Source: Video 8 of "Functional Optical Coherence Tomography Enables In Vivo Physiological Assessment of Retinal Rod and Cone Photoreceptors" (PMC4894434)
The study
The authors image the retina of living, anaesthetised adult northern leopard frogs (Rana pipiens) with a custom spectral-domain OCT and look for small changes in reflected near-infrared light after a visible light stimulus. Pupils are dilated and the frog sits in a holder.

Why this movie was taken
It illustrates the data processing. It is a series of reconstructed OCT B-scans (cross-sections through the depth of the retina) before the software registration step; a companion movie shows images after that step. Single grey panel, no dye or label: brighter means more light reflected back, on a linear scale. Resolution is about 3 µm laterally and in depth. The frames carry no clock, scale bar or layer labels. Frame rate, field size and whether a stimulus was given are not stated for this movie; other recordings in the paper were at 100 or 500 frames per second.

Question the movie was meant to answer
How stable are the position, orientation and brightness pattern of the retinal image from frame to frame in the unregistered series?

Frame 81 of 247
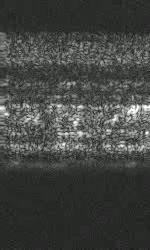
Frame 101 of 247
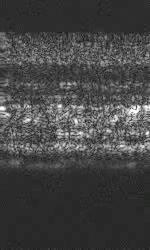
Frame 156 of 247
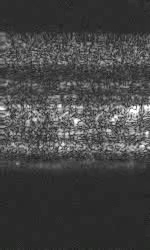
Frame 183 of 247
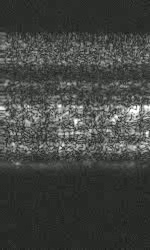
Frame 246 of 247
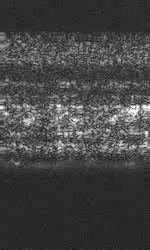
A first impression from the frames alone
The photoreceptors switch once, lastingly, to a new scattering pattern while the inner retina keeps its own. Frames: the paired cluster beside the dark column, stable through three rocking cycles, breaks up at about frames 99-113. The kymograph shows its two bright mid-depth lines ending near frame 100 and not returning. Earlier measurements in the notes give a fall in equal-depth likeness of 0.73 to 0.41 (mid band) and 0.64 to 0.32 (deeper band), while inner retina and presumed outer plexiform layer hardly change. The companion movie keeps the switch after registration. Knowledge: fast light-evoked OCT changes are mainly confined to photoreceptors and mixed in sign, and frog-type rod outer segments shorten by 100-200 nm after a flash [PMC9013890], enough to reshape speckle. Inference: an unmarked stimulus may fall near frame 98-101, so a movie meant to show registration may contain a photoreceptor response. A local slip of the outer retina is the main alternative.

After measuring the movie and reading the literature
Alignment demo movie probably contains the flash response
Partway through one frog-retina recording, published only to show image alignment, the light-catching part of the photoreceptors takes on a lasting new reflection pattern while the inner retina does not, most likely the flash response the paper already describes.

Not testable here: Movie 8 has no stimulus record, clock or no-flash twin. What follows shows an event; its cause is inferred.

Frog photoreceptors carry long outer segments, stacked membranes where light is caught. In OCT they form a thick granular band between the ellipsoid line and the pigment epithelium. Movie 8 was published to show how the image jitters before alignment.

The event is real, once in one recording. After aligning on the inner retina alone, before-versus-after likeness falls to 0.64 in mid outer segment and 0.47 at the tip band, against 0.84-0.86 within either period. The step falls at frames 96-112 in 10 of 10 column blocks at every outer-segment depth and at the ellipsoid, and in 9 of 10 pigment-epithelium-side blocks, but in 0-2 of 10 blocks of the four layers above. Against a baseline from the first frames only, altered upper outer-segment pixels rise from 0.3% to 6.4%, inner plexiform from 0.04% to 0.08%. Brightening and dimming nearly cancel. The change begins at frames 98-101, builds over many distinct frames and does not reverse. It is not strictly confined: the ellipsoid has a smaller clear step and the choroid a slight dip.

A splice or whole-eye slip should alter the inner layers; they do not step. Registration is not the cause, because the raw movie shows the step. A spontaneous outer-retinal movement remains possible.

The likely explanation is ordinary. The paper's main result is a fast, lasting, mixed-sign outer-segment signal after a flash, slight at the ellipsoid and pigment epithelium, lacking as a fast signal in its no-flash control. The three processed stimulus movies I opened show it at the same depth. So Movie 8 is very probably a stimulated trial reused to illustrate alignment, though text, legends and all eight figures leave this unsaid. An earlier supporting argument, a delayed inner-retinal change, did not hold: inner layers drift at much the same rate before and after.

One small thing is not plotted in the paper. At the switch the upper and middle outer-segment pattern moves 0.3-0.5 pixel toward the inner retina, outside the range of 35 same-state comparisons. Shortening is known in isolated frog and Xenopus rods from the review I opened, PMC9013890, but here it is not shown: the tip band moves less than the middle, its interval includes zero, some lateral shifts appear, and part of the spacing change comes from the ellipsoid's brightness profile. The source already reports photoreceptor displacement in Movie 7, and two closely related papers could not be opened. Flash and no-flash trials with phase-sensitive OCT would decide.

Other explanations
1. Splice of two recordings, ~1%: ELM, IPL, OPL and INL show no step; rocking continues; OS changes over many distinct frames. 
2. Whole-eye or out-of-plane slip, ~2%: inner layers do not step (0-2 of 10 blocks). 
3. Spontaneous local movement of the outer retina, ~5%: a whole-pixel slide is excluded (for 17 of 18 patches the best match within +/-10 px is zero shift, the other -1,-1 with 0.81 vs 0.80). Sub-pixel OS movement is present and cannot by itself separate light-evoked from spontaneous. 
4. Spontaneous scattering change without flash, ~3%: against it, Fig 3a1/b no-flash control shows only slow late change; one control, not this recording. 
5. Registration or compression artefact, ~1%: step is in the unregistered movie; keyframe-like jumps recur throughout and are not layer-limited.

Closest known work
PMC4894434 (source, opened): same species, instrument and kind of response; what is left is only that Movies 8-9 very probably contain it. 
PMC9013890 (review, relevant passages opened): isolated frog rod OS shrink in light, Xenopus rod OS shorten 100-200 nm and recover in about 10 s, OCT of transient phototropic OS change; human phase OCT shows elongation instead, which is evidence against assuming shortening. What is left over: in vivo frog, intensity OCT, a sub-pixel inward shift in one recording. 
PMC4428573, PMC4428569 (likely the closest work, by the same group): tried, not in the open collection, so not excluded as having reported the displacement. 
PMC11770343, PMC12775420, PMC11186825: search openings only, light-evoked OS shrinkage, contraction or deformation in other species.

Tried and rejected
Delayed inner-retina response as supporting evidence: withdrawn, the drift rate hardly differs before and after. The earlier 0% pre-event activation was circular (baseline included those frames) and is replaced by the held-out test. Spline-based shift search replaced, since interpolation favours fractional shifts and the lateral search hit its limit. Movie 7's pair was not registered, so its depth profile (low likeness in inner layers too) is not used. Dating the stimulus from frame counts fails. My earlier statement that the choroid stays put is dropped.

